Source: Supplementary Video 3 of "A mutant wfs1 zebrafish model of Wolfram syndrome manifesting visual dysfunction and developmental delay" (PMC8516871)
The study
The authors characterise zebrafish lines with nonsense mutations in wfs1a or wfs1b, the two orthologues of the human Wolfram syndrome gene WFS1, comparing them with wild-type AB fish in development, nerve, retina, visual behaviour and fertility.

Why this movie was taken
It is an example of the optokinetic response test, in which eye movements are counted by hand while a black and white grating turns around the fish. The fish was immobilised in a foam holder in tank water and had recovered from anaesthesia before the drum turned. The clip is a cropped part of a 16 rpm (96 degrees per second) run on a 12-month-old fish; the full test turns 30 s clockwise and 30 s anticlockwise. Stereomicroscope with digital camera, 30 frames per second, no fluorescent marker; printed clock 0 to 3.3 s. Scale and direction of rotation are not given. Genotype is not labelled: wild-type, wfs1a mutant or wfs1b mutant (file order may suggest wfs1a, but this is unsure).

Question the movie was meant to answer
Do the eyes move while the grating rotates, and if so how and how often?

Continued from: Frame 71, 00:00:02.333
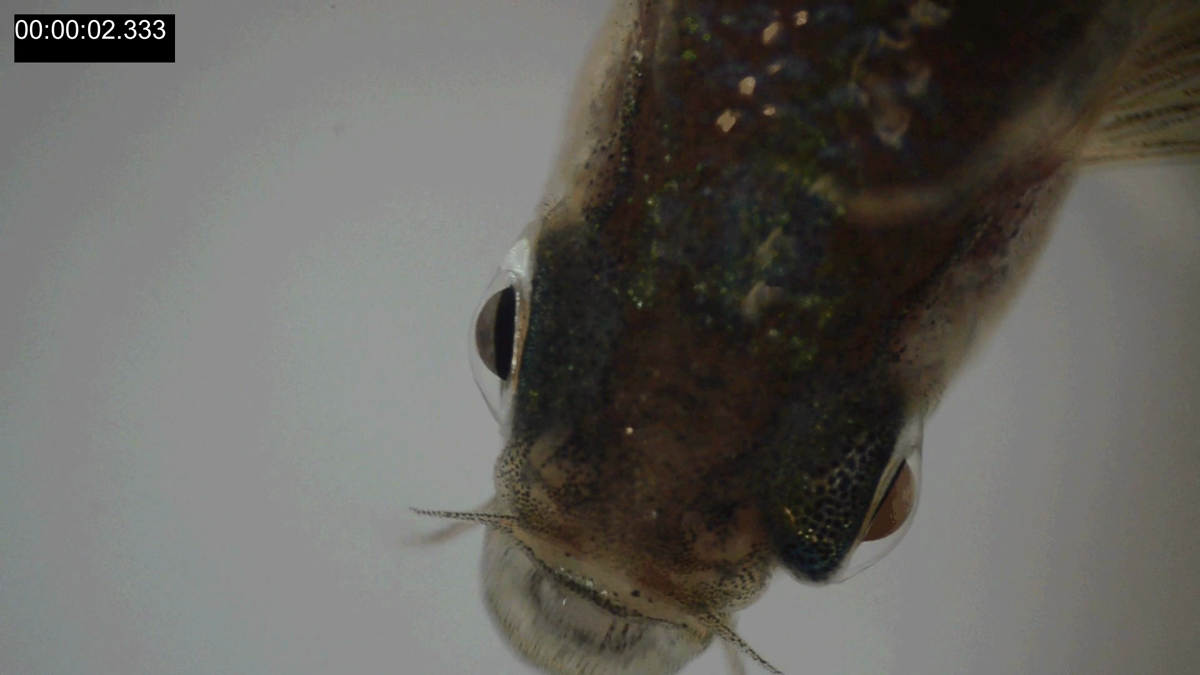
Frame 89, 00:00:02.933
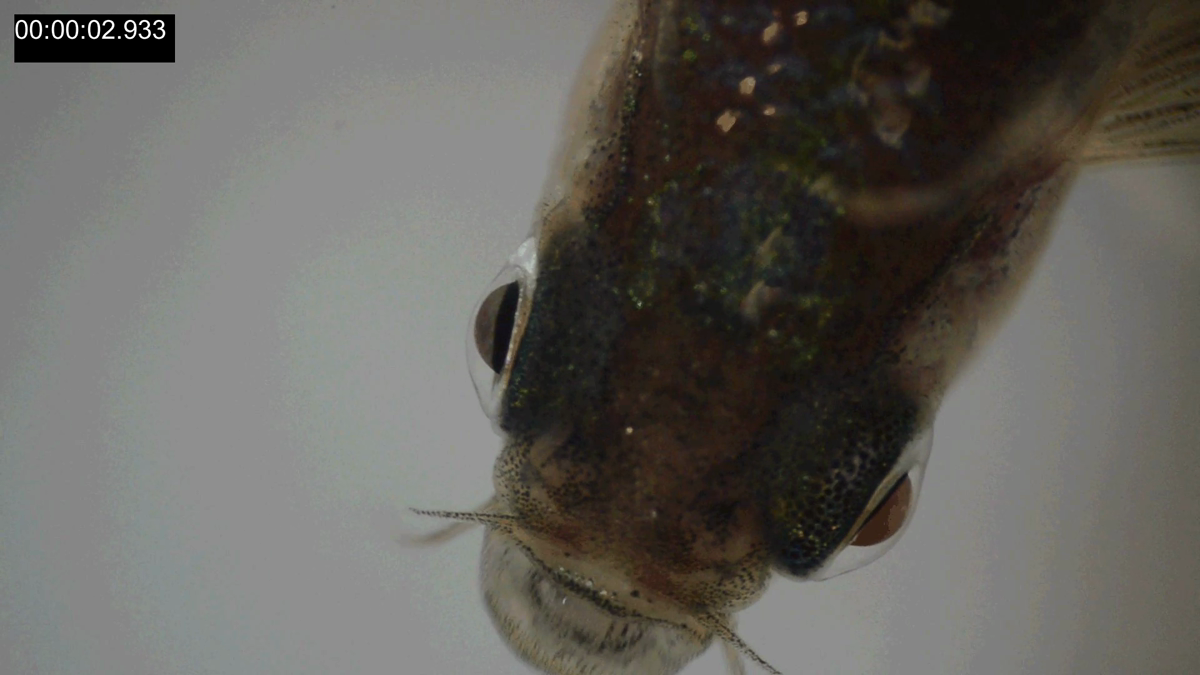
The fish spends this whole interval in one slow phase, turning both eyes together without a reset. Against a still skull, the eye on the pectoral-fin side rotates toward the snout by about 10 to 11 degrees and the opposite eye toward the tail by about 8. Cheek movement, which pushes the eyes outward and back on opposite sides, cannot explain a steady turn in one rotational sense.

Such a conjugate turn probably comes from the medial rectus of the fin-side eye, driven by the oculomotor nucleus, and the lateral rectus of the opposite eye, driven by the abducens nucleus. The steady build-up over 0.6 s, at about 16 to 18 degrees per second in the fin-side eye and 13 in the other, fits optokinetic following rather than a spontaneous saccade.

The eyes are still turning at the end: during the latest breath they advance nearly 2 degrees, where full-speed tracking would cover 13. By 2.933 s the fin-side eye is about as far toward the snout as it stood just before earlier resets. Breathing continues at the same rate.

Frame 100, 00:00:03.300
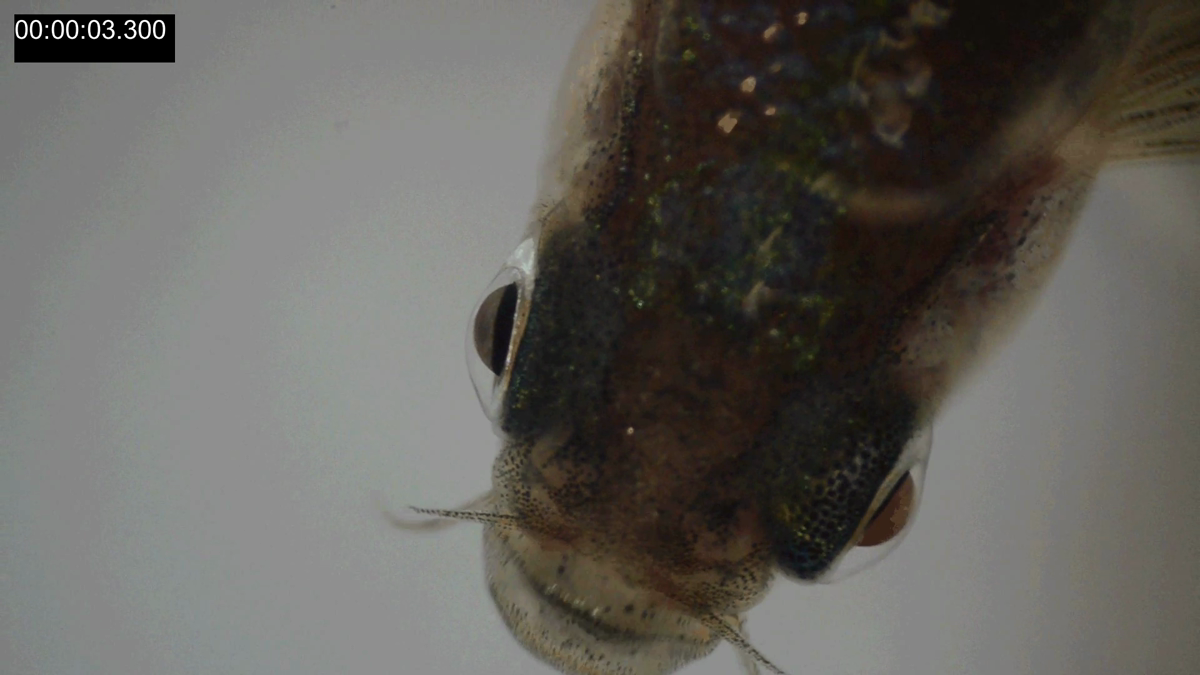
The fish resets its eyes once more and is following again when the clip ends. Soon after 2.967 s both eyes flick back within about 0.07 s, by roughly 9 degrees in the fin-side eye and 4 to 5 in the other. The fin-side eye then drifts toward the snout and the opposite eye toward the tail, regaining about 5 and 3 degrees by 3.300 s. The end angle therefore resembles that at 2.933 s only because most of the reset has been made up. Gaze is not being held steady.

This reset begins as the gill cover flares rather than as it closes, so the saccades are not locked strictly to one part of the breath. The fin-side eye again moves faster than the other, about 20 degrees per second against 12, so the two eyes are yoked in direction but not equal in speed. Full-speed following would cover about 35 degrees in this interval.

Breathing keeps its rate, mouth opening before the covers flare. Repeated slow phases and resets now show a working optokinetic loop that slips far behind the drum. Unknown genotype and the demanding speed leave the cause of that slip unresolved.

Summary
The fish shows a repeating, conjugate optokinetic reflex. In zebrafish generally, direction-selective retinal ganglion cells signal image motion to the pretectum, which drives the eye-muscle nuclei. Here the pectoral-fin-side eye drifts slowly toward the snout while the opposite eye drifts toward the tail. Both then snap back the other way, the fin-side eye toward the tail, at about 0.42, 0.98, 1.68, 2.28 and 2.98 s. Each slow phase between resets lasts about 0.5 to 0.7 s. Resets turn the fin-side eye by about 7 to 13 degrees and the opposite eye by about 4 to 10.

Meanwhile the gills are pumped about 6.8 times per second, mouth leading opercula by roughly 35 ms. Each breath carries the eyes passively outward and back but adds only about half a degree of rotation, while the skull stays almost still.

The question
Yes: both eyes move in a slow phase followed by a fast reset. Five resets in 3.3 s, with four intervals averaging about 0.64 s, give roughly 1.5 per second. The slow phase runs at about 15 to 21 degrees per second in the fin-side eye and 11 to 16 in the other, so the eyes follow at under a quarter of the drum's 96 degrees per second. If the slow phase follows the drum, the grating turns clockwise as seen in the image.

The movie answers whether, how and how often the eyes move in this clip. It cannot assign a genotype effect, with one unlabelled fish, one speed and one probable direction. The paper's other two clips from the 16 rpm test, also unlabelled, show the same direction but eight and two resets in the same time, so response strength differs widely among the three fish shown.

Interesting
1. The eyes slip far behind the drum, and I am fairly sure of this because two separate regions of the fin-side eye give similar angles. The speed is probably not a limit for the species: in the eight-reset clip the eyes follow at roughly 50 degrees per second or more, and in the two-reset clip at only about 7 to 8. Whether the differences come from genotype, arousal or individual variation is a guess; repeated runs on labelled fish at several drum speeds would test it.

2. The fin-side eye, which follows toward the snout, moves faster than the eye following toward the tail. This might reflect stronger following in the snoutward direction, but a difference between the two eyes' views is also possible. Confidence is moderate for the difference and low for its cause. Reversing the drum should make the other eye the faster one if direction is what matters.

3. Resets start at fairly similar fin-side eye angles, within about 3 degrees of one another, at intervals of about 0.57 to 0.70 s. The saccade generator may therefore fire near a set deviation. Four of five resets came as the gill covers were closing or just closed, and one as they flared. Confidence is low for both patterns with five resets. If deviation sets the trigger, changing slow-phase speed should change the interval but leave the starting angle similar; longer recordings would show whether breath phase matters.

